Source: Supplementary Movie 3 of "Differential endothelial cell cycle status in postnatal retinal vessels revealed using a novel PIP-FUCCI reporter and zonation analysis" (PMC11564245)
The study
The authors put the fluorescent cell cycle reporter PIP-FUCCI into cultured primary human umbilical vein endothelial cells (HUVEC) and into mouse retinal vessels, to ask how cell cycle stage relates to endothelial cell behaviour.

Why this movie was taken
It is one of three movies, for G1, S and G2, used to track migration; this one is for S phase. HUVEC carry the reporter by lentivirus, with no other treatment described. Nuclear green is mVenus-Cdt1(1-17) and red is mCherry-Geminin(1-110). Green only is read as G1/G0, red only as S, and both together (yellow/orange) as G2. The caption says a green line traces the migration of the tracked cell; it is not evident in the first and last frames, and which cell is tracked is not stated. Single panel, widefield or confocal not stated, 20x objective, 37 °C. One frame per 10 min, 50 frames, clock 0 to 490 min. Scale bar 20 µm.

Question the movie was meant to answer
How does an endothelial cell move while the reporter places it in S phase, and does movement differ between cell cycle stages?

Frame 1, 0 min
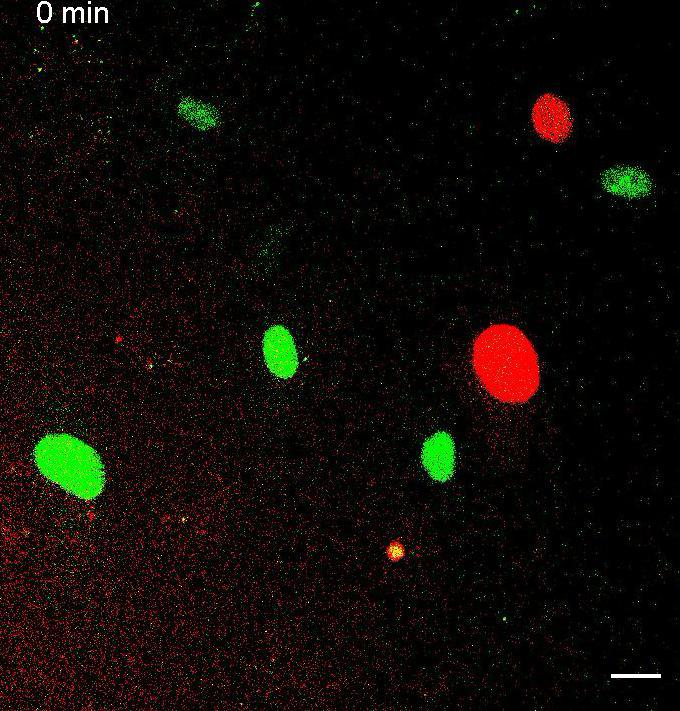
These are human umbilical vein endothelial cells, seen only through their nuclei, so nuclear displacement has to stand in for cell migration. Endothelial cells generally crawl by actin-driven protrusion, integrin adhesion and rear contraction, with the cytoskeleton carrying the nucleus along.

The reporter reads two degradation systems. At active replication forks, CRL4-Cdt2 destroys Cdt1(1-17) bound to PCNA, so mVenus is lost in S phase and returns in G2. APC/C-Cdh1 destroys Geminin(1-110) in G1, so mCherry builds up only after that ligase is shut off. The experiment asks how a cell moves while Geminin is present and Cdt1 is being cleared.

At the start the population is unsynchronised. Two nuclei carry Geminin without evident Cdt1, placing them in S phase, and five clear nuclei carry Cdt1 alone, placing them in G1/G0. The differing Cdt1 levels probably reflect uneven lentiviral expression as much as cycle position. One S-phase nucleus is about 30 µm long and the other about 20 µm; DNA content, ploidy or flatter spreading could explain this, but a G1/G0 nucleus is similarly large, so size does not give the stage. The double-positive body, about 7 µm across, is too small for a typical HUVEC nucleus and is probably a cell fragment or debris rather than a G2 cell.

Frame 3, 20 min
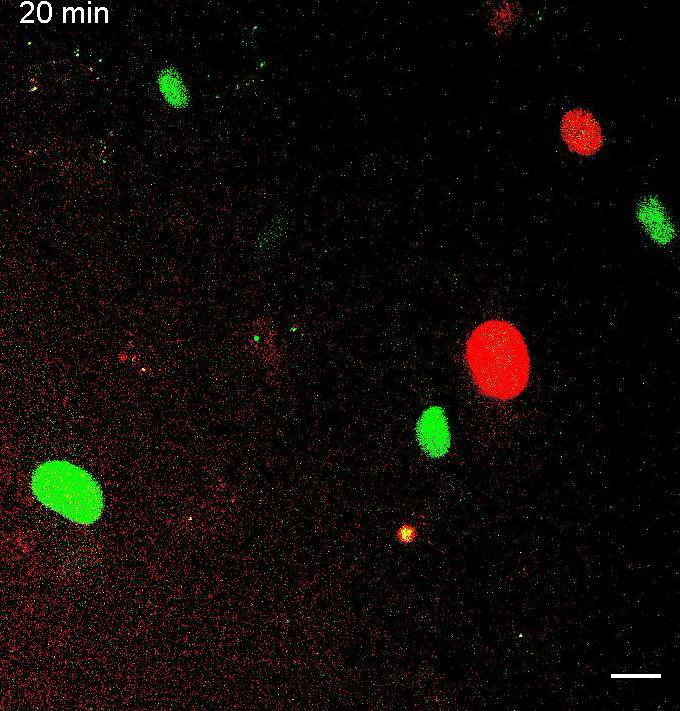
One cell that carried only Cdt1 has probably crossed from G1 into S phase. Its mVenus-Cdt1 signal was strong at the start and was gone within 10 min, and a faint, nucleus-sized patch of Geminin now lies where that nucleus was. PCNA loaded at newly fired origins would expose Cdt1(1-17) to CRL4-Cdt2 and clear it quickly, while Geminin must be synthesised and so rises slowly. The loss is abrupt, so detachment, death or a shift out of focus remains possible; a continued Geminin rise would support S entry.

The cells also crawl in different directions, so drift of the whole field cannot explain it. The smaller S-phase nucleus moved about 13 µm and the larger only 3–4 µm, while the remaining clear G1/G0 nuclei moved about 10–19 µm. S phase therefore does not set one speed here. Two G1/G0 nuclei turned their long axes closer to their direction of travel, probably through cytoskeletal forces. Another Geminin-positive nucleus is entering the field.

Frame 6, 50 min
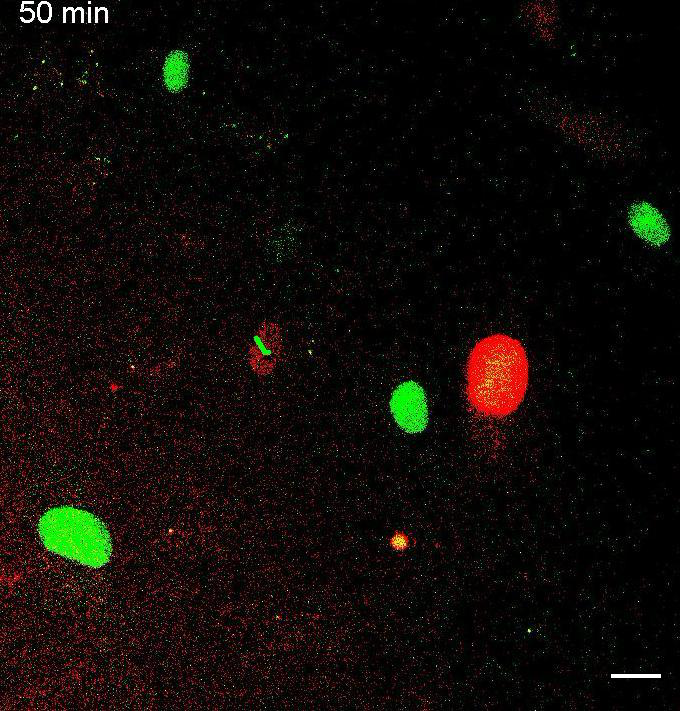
The cell thought to have entered S phase is confirmed: Geminin keeps building up while Cdt1 stays undetectable, so APC/C-Cdh1 is probably off while CRL4-Cdt2 works at the forks. The migration line starts on this cell, making it the tracked one. It shifts only about 3–7 µm, uncertain while the nucleus is faint, while two G1/G0 nuclei travel about 14 and 18 µm.

The large S-phase nucleus is beginning to regain mVenus: the signal inside its Geminin-positive area climbs at every frame and shows as speckling by 40–50 min, perhaps the first return of Cdt1 as replication ends and G2 begins.

The smaller Geminin-positive nucleus had also been gaining mVenus, by about two thirds between 0 and 30 min with Geminin level, so it had probably reached G2 with a weak Cdt1 signal. Between 30 and 40 min it lost its boundary, leaving a faint, elongated patch about 50–60 µm long that still carries both reporters. Breakdown of the nuclear envelope at mitosis would release them into the cytoplasm; rupture or death remains possible, and two daughters would decide it.

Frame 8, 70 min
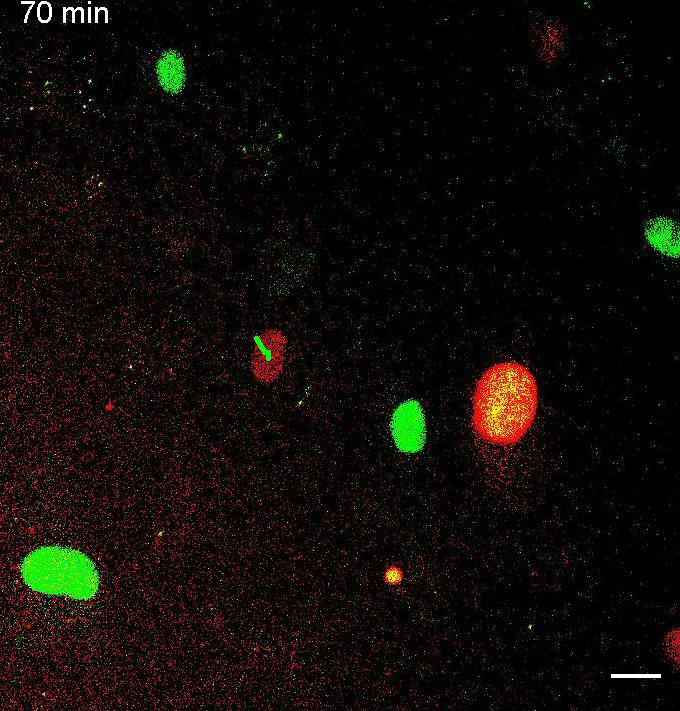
The large Geminin-positive cell is passing from S phase into G2. Its mVenus-Cdt1 strengthens at each time point while Geminin stays high, as expected when replication forks finish, PCNA leaves the DNA and CRL4-Cdt2 loses its target. It also moves about 12 µm, but G1/G0 neighbours travel roughly 8 and 16 µm in a similar direction, so G2 entry need not be the cause.

The elongated patch has probably completed mitosis. By 60 min it has resolved into two faint mVenus patches about 27 µm apart, still present at 70 min, and its Geminin is gone. APC/C activated at anaphase would destroy Geminin while sparing Cdt1, leaving two early G1 daughters. The patches are diffuse, probably because the reporter released at envelope breakdown has not yet gathered back into compact nuclei. This supports G2 with weak mVenus for the smaller nucleus just before it dispersed.

The tracked S-phase cell gains Geminin, still without detectable Cdt1, and advances only about 4 µm. Another Geminin-positive nucleus enters the field.

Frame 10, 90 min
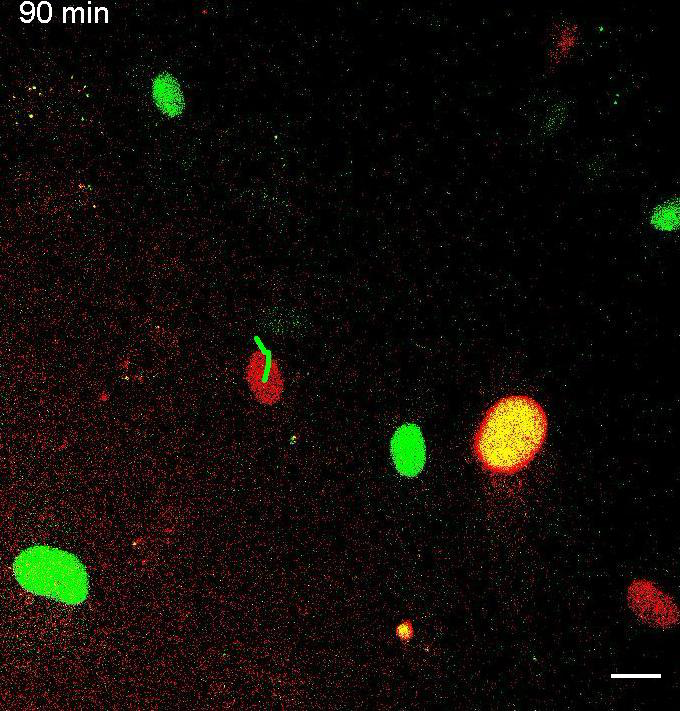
The large cell is now established in G2. Its mVenus-Cdt1 has risen from patchy to nearly filling the nucleus while Geminin stays high, about an hour after the rise began. This gradual return fits new Cdt1(1-17) accumulating once PCNA-coupled destruction stops. The Geminin-only rim is probably spread from the brighter signal, not a separate nuclear compartment. This cell moves about 13 µm, against about 10 µm for its G1/G0 neighbour in a similar direction, so neither turns sharply at the transition.

The tracked cell remains in S phase, with Geminin still rising and Cdt1 undetectable. It advances about 9 µm, faster in the second 10 min, and keeps bending away from its first heading. It therefore crawls unevenly within one stage, probably as protrusion and adhesion fluctuate. Another S-phase cell crawls into view against that direction, while the large G1/G0 nucleus moves only 3–4 µm.

The presumed daughters remain as two faint mVenus patches, supporting mitosis.

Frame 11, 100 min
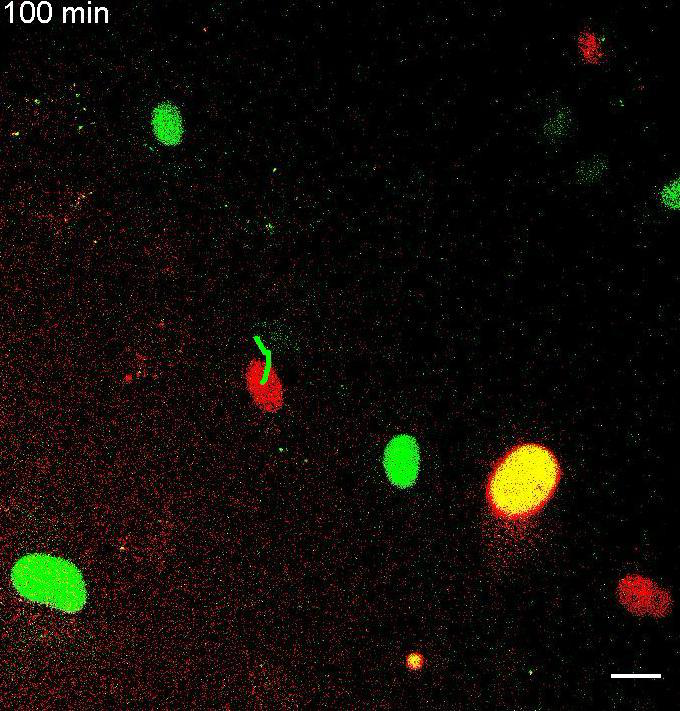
The large G2 cell makes its fastest move so far, about 19 µm in 10 min against about 12 µm over the previous 20 min. Its mVenus-Cdt1 fills more of the nucleus while Geminin stays high, so S-phase destruction of Cdt1 remains off. A faint Geminin haze lies just ahead of the nucleus and is clearer now, probably reporter in thicker cytoplasm on the leading side, though glow from the bright nucleus could add to it. The small double-positive body moves about 13 µm in a similar direction and may be carried on this cell, but no membrane is visible to show contact.

This burst is not a simple stage effect: G1/G0 nuclei travel from about 3 to 12 µm, one of them in the opposite direction, which also rules out field drift.

The tracked cell stays in S phase, Cdt1 undetectable, and slows to about 2–4 µm. The S-phase cell near the edge moves about 5 µm, its nucleus now indented, perhaps by cytoskeletal forces. The presumed daughters stay faintly mVenus-positive, about 23 µm apart.

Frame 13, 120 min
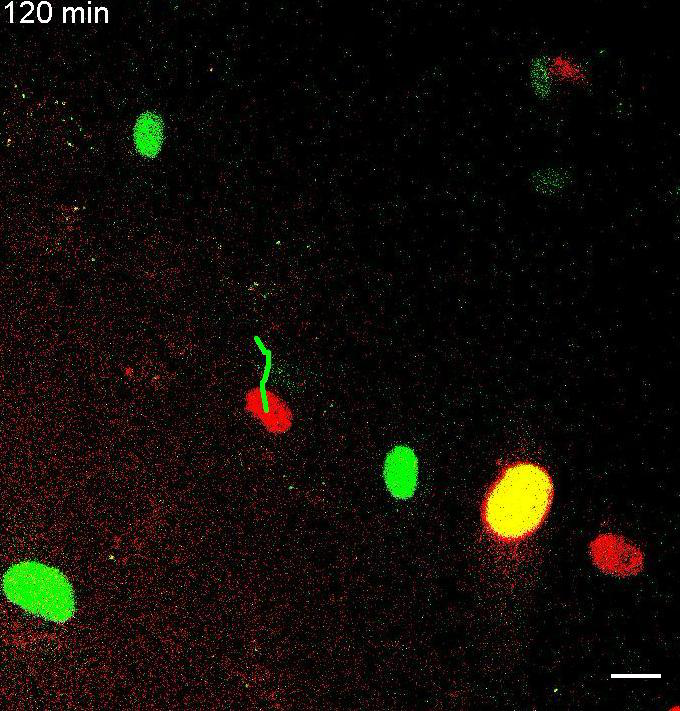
The presumed daughters are moving apart, which supports mitosis. Their separation grows from about 23 to 41 µm, nearly all in the last 10 min. Both remain mVenus-positive without evident Geminin, as expected in early G1, and the upper one looks denser and more elongated, probably as it flattens and respreads. It now lies against a Geminin-positive S-phase nucleus, so these cells probably touch or overlap, though no membranes show it.

The tracked cell remains in S phase and advances about 10 µm, mostly after 110 min, so its slow spell was a pause. The other S-phase cell crawls about 19 µm in nearly the opposite direction, and its nuclear indentation eases. S phase therefore fixes neither speed nor heading; G1/G0 nuclei move about 4–9 µm.

The large G2 cell slows to about 9 µm in 20 min, its mVenus-Cdt1 still filling in. The small double-positive body moved about 14 µm by 110 min while this cell moved only 3–4 µm, which weakens my suggestion that it was being carried.

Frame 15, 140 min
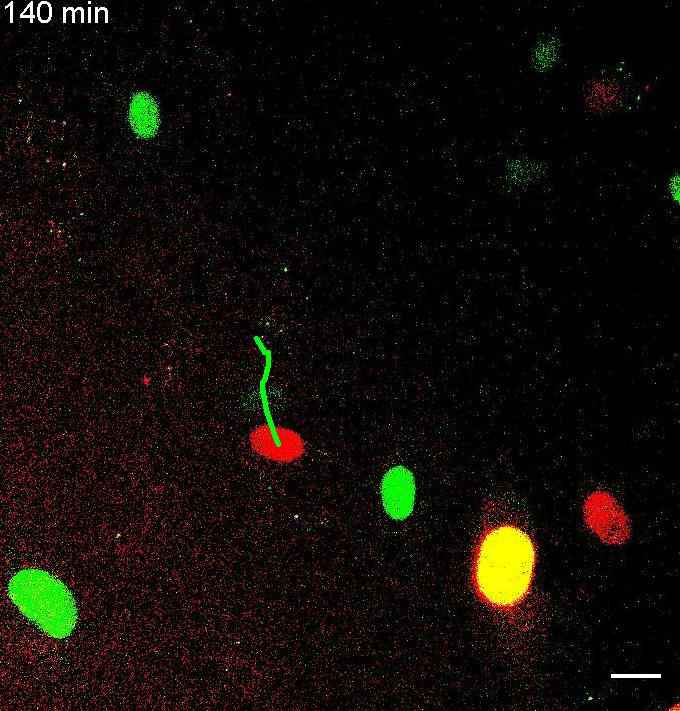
The large G2 cell has sped up again, covering about 9 µm and then 17 µm in successive 10-min steps, so its slow spell was a pause within G2. Its nucleus turns its long axis toward the direction of travel, probably under cytoskeletal forces. Geminin haze now extends both ahead of and behind the nucleus, so it is a poor marker of the leading side, contrary to my earlier suggestion.

The tracked cell stays in S phase, with Cdt1 undetectable, but slows from about 10 to 4 µm per step. Its nucleus turns crosswise to its path, so nuclear alignment is not required for crawling. The S-phase cell beside the G2 cell moves about 16 µm in nearly the opposite direction; G1/G0 nuclei move about 5–8 µm.

The presumed daughters separate to about 47 µm, still in early G1. The Geminin-positive neighbour leaves the upper one and looks dimmer and more diffuse, perhaps through flattening or a focus change. Another G1/G0 cell enters.

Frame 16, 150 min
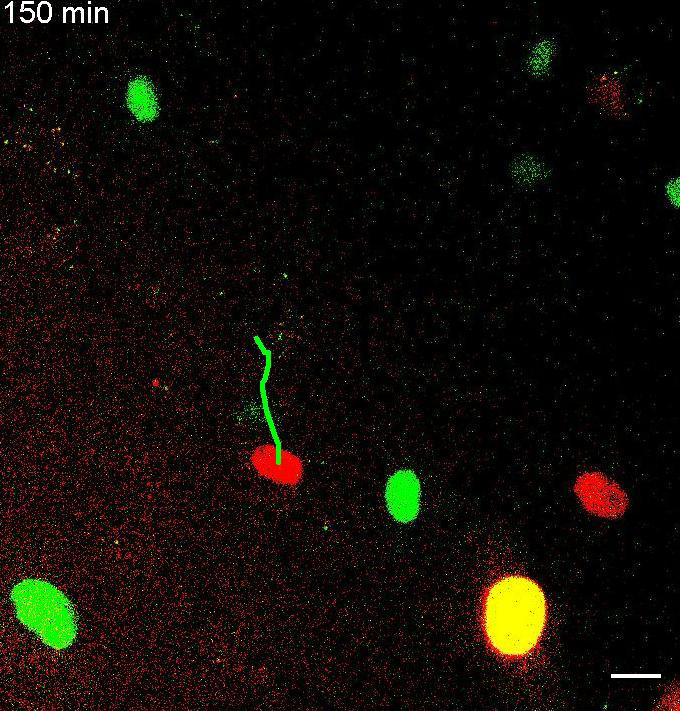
The large G2 cell is in a sustained run: its nucleus advances about 20 µm after 17 µm in the previous step, on nearly the same heading. It probably keeps one protrusive front and steady adhesion turnover, though neither is visible. Its mVenus-Cdt1 now fills the nucleus almost completely while Geminin stays high, and there is no sign yet of mitotic envelope breakdown.

The tracked cell remains in S phase and picks up again to about 8–9 µm, its nucleus still lying crosswise, so its slow step was another pause. A faint, nucleus-sized mVenus patch trails it and moves about 7 µm; this is probably a weakly expressing G1/G0 neighbour, not Cdt1 returning in the tracked nucleus. The other S-phase cell slows to about 9 µm while still heading almost the opposite way. G1/G0 nuclei move about 3–7 µm.

The presumed daughters stop separating, at about 46 µm, and remain mVenus-positive. A further Geminin-positive cell is entering near the G2 cell.

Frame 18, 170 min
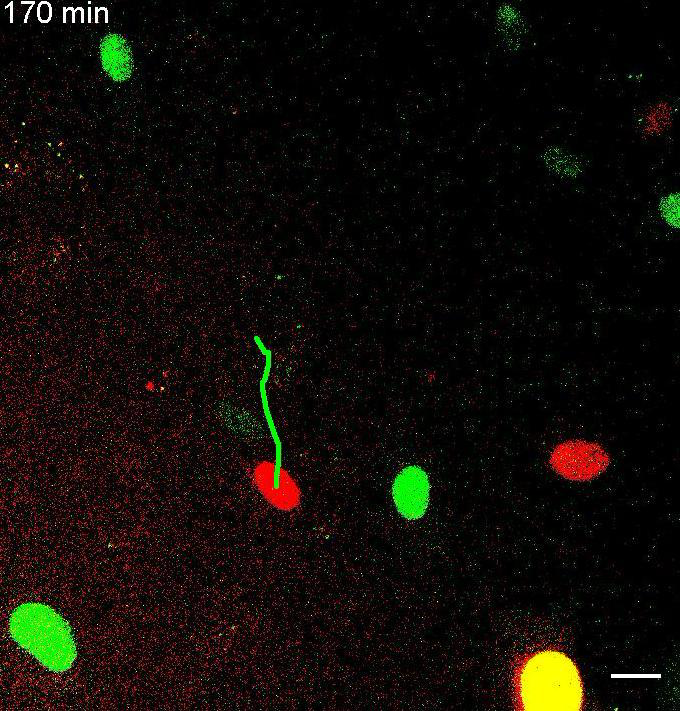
The large G2 cell keeps up its directed run, advancing about 16 and then 18 µm on nearly one heading until its nucleus meets the field edge. Geminin and mVenus-Cdt1 both stay high and the visible nuclear boundary stays intact, so this is still migration before mitosis.

The tracked cell remains in S phase, with Cdt1 undetectable, but slows from about 6 to 3–4 µm per step while its nucleus turns toward its path. Nuclear alignment therefore does not predict speed here. The faint mVenus patch drifts away from it, supporting a separate G1/G0 neighbour.

The other S-phase cell also slows, from about 10 to 7 µm. Sparse mVenus specks in its nucleus might be the first return of Cdt1, but could be noise. One G1/G0 nucleus covers about 20 µm, another only 3–4 µm, so variation within a stage is large.

The presumed daughters resume separating, from about 44 to 59 µm after 160 min, so the earlier stop was a pause.

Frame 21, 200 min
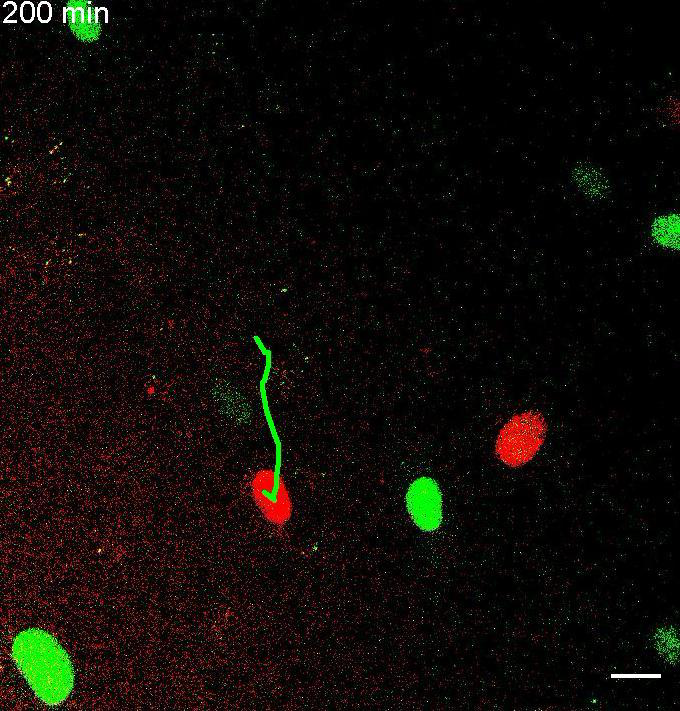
The tracked cell has almost stalled while still in S phase: Geminin stays high, Cdt1 is undetectable, and its nucleus gains only about 5 µm in 30 min. Its path steps forward by 180 min, back about 4–5 µm by 190 min, then forward again. Competing protrusions or unsteady adhesion could cause this, but rotation of the nucleus, now better aligned with its earlier path, could contribute at this small scale.

The other S-phase cell is probably nearing G2 as it crawls. Its mVenus specks build up slowly at each time point while Geminin stays about level, which favours a real return of Cdt1 over noise. It moves about 8–10 µm per step, then veers as its nucleus rotates after 190 min, so its earlier slowing was temporary. G1/G0 nuclei travel about 7–20 µm over the interval.

The large G2 cell advances another 16 µm by 180 min and leaves by 190 min, so its mitosis cannot be followed. The presumed daughters continue apart until the upper one exits. A faint Geminin-positive nucleus near the edge looks compact and brighter only at 190 min; rounding or a focus change could explain that.

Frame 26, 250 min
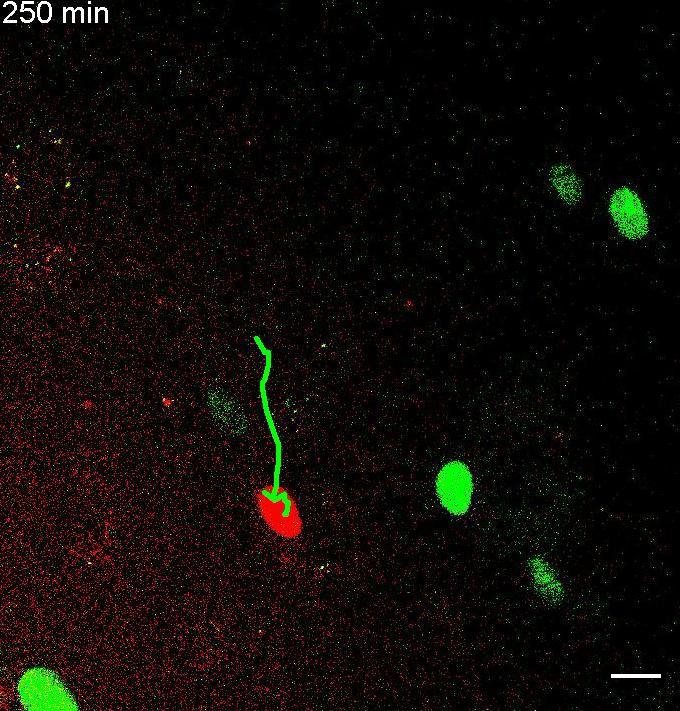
The S-phase cell to the right of the tracked cell has probably entered mitosis. Its mVenus keeps rising until 210 min inside a nucleus that still has a sharp edge, about a third above its level 40 min earlier, so it had probably passed into G2 with weak Cdt1. By 220 min Geminin has spread into a dim, roughly round patch about 30 µm across, as expected when the nuclear envelope breaks down. Geminin persists at 230 min and is gone by 240 min, leaving a broad, very faint mVenus haze there. APC/C activation at anaphase would destroy Geminin and spare Cdt1. No daughters are resolved yet, so rupture or death remains possible. If this is mitosis, its latest crawling before the breakdown was probably G2 movement and not S-phase movement.

The tracked cell stays in S phase, about four hours after entry, with Cdt1 undetectable. Its nucleus gains only about 6–8 µm in 50 min, so the stall persists. A weak mVenus G1/G0 cell crawls about 55 µm inward from the edge, fastest after 230 min, while other G1/G0 nuclei move about 3–18 µm.

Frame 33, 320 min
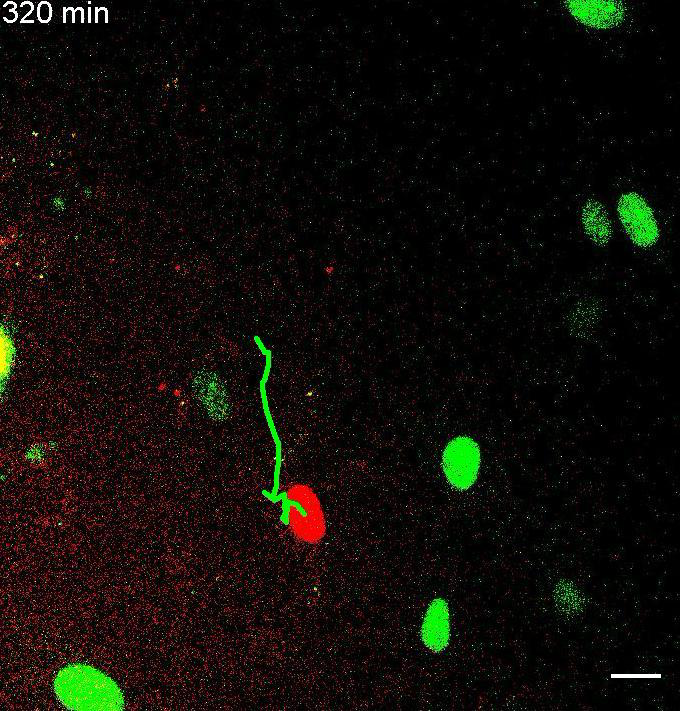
The presumed second mitosis now has support. The faint mVenus haze beside the tracked cell draws apart by 280 min and resolves by 300 min into two faint nucleus-sized patches without evident Geminin, about 90 µm apart, then about 113 µm by 320 min. These are probably early G1 daughters respreading and crawling apart, although unrelated dim cells cannot be excluded.

The tracked cell remains in S phase, about five hours after entry, with Geminin high and Cdt1 undetectable. It creeps about 4 µm forward by 280 min, is back about 7–8 µm by 300 min, then steps sideways to net only about 10 µm in 70 min. It is probably searching without one stable front.

The weak G1/G0 cell crawls about 47 µm inward while its mVenus-Cdt1 brightens strongly. Cdt1(1-17) probably accumulates while CRL4-Cdt2 has no replication-bound target, though focus may add to it. Other G1/G0 nuclei move about 5–20 µm, and a double-positive, probably G2, nucleus appears at the edge.

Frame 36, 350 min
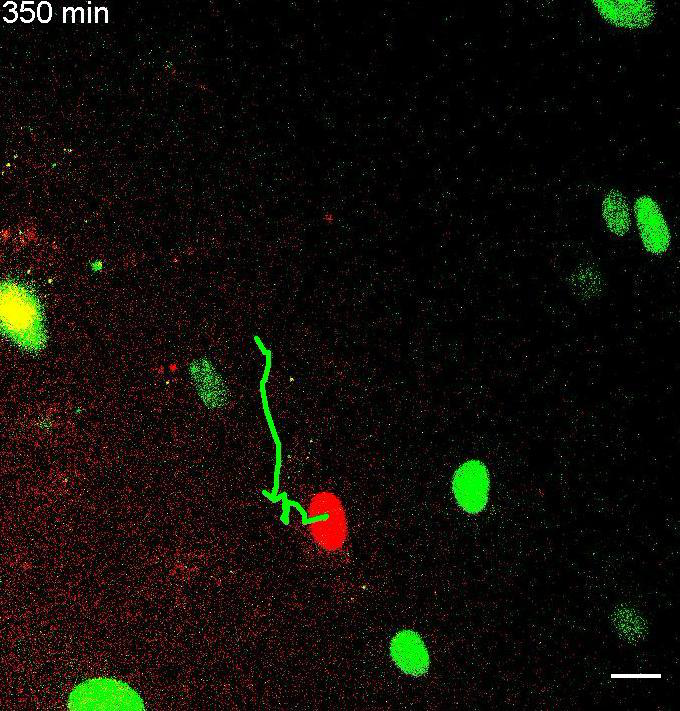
The tracked cell makes another short, uneven crawl while still in S phase, about five and a half hours after entry. Geminin stays high and Cdt1 undetectable, so CRL4-Cdt2 is probably still clearing it at active forks. The nucleus shifts about 9 µm sideways, mostly between 330 and 340 min, then barely moves. The new direction departs sharply from its early path, so this is a turn without a sustained run.

The cell entering at the far left is probably in G2: Cdt1 and Geminin stay high together for 30 min as its nucleus advances roughly 20 µm. S entry should have cleared Cdt1 sooner. Its Cdt1-only rim probably reflects the stronger mVenus signal.

The presumed daughters of the second mitosis separate further, from about 113 to 138 µm, the lower one covering most of that at a steady 8–10 µm per step. They remain faintly mVenus-positive, consistent with early G1, though their origin is still unproven. The two bright G1/G0 nuclei nearest the tracked cell move about 10 and 15 µm.

